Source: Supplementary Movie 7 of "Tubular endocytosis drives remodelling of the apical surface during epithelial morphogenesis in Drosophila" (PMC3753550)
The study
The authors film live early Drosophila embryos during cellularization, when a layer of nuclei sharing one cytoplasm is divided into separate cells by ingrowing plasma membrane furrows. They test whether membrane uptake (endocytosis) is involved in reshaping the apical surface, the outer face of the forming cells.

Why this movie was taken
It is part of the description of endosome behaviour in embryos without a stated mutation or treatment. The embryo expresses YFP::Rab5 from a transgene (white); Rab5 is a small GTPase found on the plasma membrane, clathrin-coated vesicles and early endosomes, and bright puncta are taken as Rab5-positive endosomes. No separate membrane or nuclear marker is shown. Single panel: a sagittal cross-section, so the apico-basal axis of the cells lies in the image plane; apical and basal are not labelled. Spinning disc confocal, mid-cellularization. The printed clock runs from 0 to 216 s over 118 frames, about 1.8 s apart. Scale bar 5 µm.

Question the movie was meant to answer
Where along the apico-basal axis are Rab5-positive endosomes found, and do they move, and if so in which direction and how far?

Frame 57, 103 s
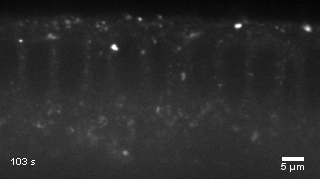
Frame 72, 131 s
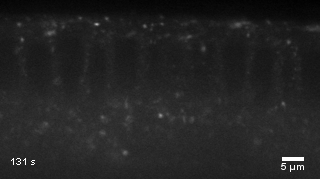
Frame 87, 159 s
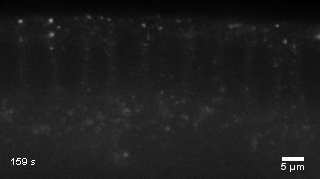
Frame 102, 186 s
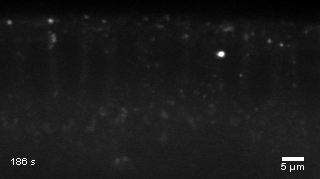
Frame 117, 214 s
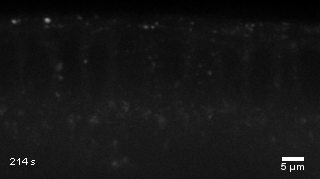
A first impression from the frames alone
The three largest Rab5 cargos each lose their compact shape at about the same depth, the nuclear base. Seen: the large endosome that leaves the surface at about 92-103 s is compact beside the nucleus, then bent and irregular at the nuclear base by 122 s and gone as one body by 129 s. The cargo launched near 131 s becomes several dim pieces at 148-159 s. The giant body becomes diffuse at 203-209 s and is almost gone by 214 s. The lanes and times differ but the depth is similar. A smaller compact endosome passes the same depth at 48-55 s and stays bright, so a depth-dependent optical effect alone is a poor explanation. Inference: a local unloading or fission zone may act on large cargo, for example where the microtubule array changes, near the furrow tips, or where recycling factors sit. Defocus is still possible because lanes may tilt out of the plane.

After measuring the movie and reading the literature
Large endosomes dim near the nuclear bases
In one living fly embryo, the three brightest internalised membrane bodies travel down beside the nuclei and fade near the level of the nuclear bases, but only one of the three is seen to split, smaller bodies fade there too, and a single image plane cannot separate break-up from moving out of view.

During cellularization, membrane taken up at the apical surface forms Rab5-positive endosomes that run down narrow lanes between nuclei. The question was whether the three largest come apart at one depth, which would suggest a place where cargo is unloaded.

The tests that would decide it, three-dimensional tracking and a second label, cannot be run on this movie, and two tests that could be run went against break-up. First, visible splitting occurs in 1 of 3 cargos. Second, even in that one, signal around it does not rise as its own signal falls, and specks lay beside it before it split. The bright pieces may be partly bystanders.

Fading itself is real. All 3 lose most of their signal on approaching the nuclear base, with the last half-peak frame at 13.0-15.0 µm and the base at about 16-18 µm. In two of them dimming starts well above it. The zone is not special to large cargo: depth of loss is unrelated to brightness in 16 tracks. It is a feature of descending cargo generally: 13 of 16 tracks dim faster there than beside the upper nucleus, and 16 of 19 dim within it.

In the same zone descent slows and sideways movement rises, as expected where a confined lane opens into free cytoplasm. In one optical plane, cargo that spreads there would also leave focus. That is inference: z was not recorded, and the fading bodies broaden little, which fits Rab5 release at least as well. The small cargo used by the first reader to dismiss an optical cause brightens on its way down, so it was probably entering the plane.

Other movies do not settle it. Movie 6 cannot resolve such runs. In Movie 8, with a secreted luminal marker at a later stage, neither of 2 bodies breaks up at 15 µm.

The paper reports and plots the constant run to the nuclear base, describes a stable population below, and proposes maturation to late endosomes. Its figures and supplement do not examine the end of single runs. Shrinkage, fragmentation and Rab5 loss during endosome maturation are known elsewhere.

My reading: exit from the plane after leaving the lane is most likely (60%), then Rab5 release (20%), then fission (15%). What is left as new is modest: in this embryo, the end of many runs coincides with fading signal, so arrest and signal loss should be separated before the stopping depth is interpreted.

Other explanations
1. Rab5 release (maturation) with the membrane still in place: about 20%. For: signal falls without spreading, in 3 of 3; width hardly changes in C1 and C3; the authors suggest maturation to late endosomes. In Movie 8 one sec::GFP body goes from 10 to 21 µm and stays single to about 98 s while shrinking; another stays bright for over 100 s at 20-27 µm. Against: no Rab7 or luminal label with Rab5; C2 changes shape.
2. Local fission: about 15% as the main cause for all three. For: two lobes then a cluster in C2, bending in C1. Against: pieces resolved in 1 of 3; ring signal around C2 does not rise, and specks were present beside it before it split (frame 79), so the specks cannot all be counted as its fragments. Pieces could be too dim or leave the plane.
3. Optics, contrast or bleaching alone: about 5%. Against: bleaching-corrected; cytoplasmic background is not lower at that depth; a basal body at y140-164 stays detectable. It does itself fall from 2.5 to 0.9, and the brighter cytoplasm there lowers contrast.

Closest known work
Nearest: PMC3753550 (opened): same movie and same stopping depth. Left as new: descending Rab5 signal usually fades in that zone (16 of 19 tracks), so some track ends may be signal loss rather than arrest. PMC9630563 (opened, passages): macropinosomes shrink, tubulate and fragment while maturing; immune cells, no fixed depth. PMC8635980 (opened, passages): Rab5-to-Rab7 conversion on enlarged endosomes; also says maturing endosomes move out of focus within seconds or minutes. PMC8041880 (opened, passages): model of endosome fusion, fission and Rab5/Rab7 maturation. PMC514490 and PMC4836198 (abstracts only): Rabankyrin-5 on macropinosomes; Nuf/Rab11 transport.

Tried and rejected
Size-specific loss (rho -0.01; P 0.15). In-plane dispersal of C2: an earlier reading from wide circles (150 to 102) was withdrawn, because the ring outside the cargo was already bright before the split and did not rise; a matched circle 50 px to the right also rose, from -22 to 96, so wide circles are noisy. Movie 6 as a repeat (slow drifting texture only). Movie 8 as a projection control (2 bodies, other marker; the frame 58 depth of body B is an apical-edge failure, and body A is probably lost by the tracker after frame 13). Automated tracks can swap partners; C1-C3 were also followed by eye and by a separate tracker. Frames of one movie, one embryo.

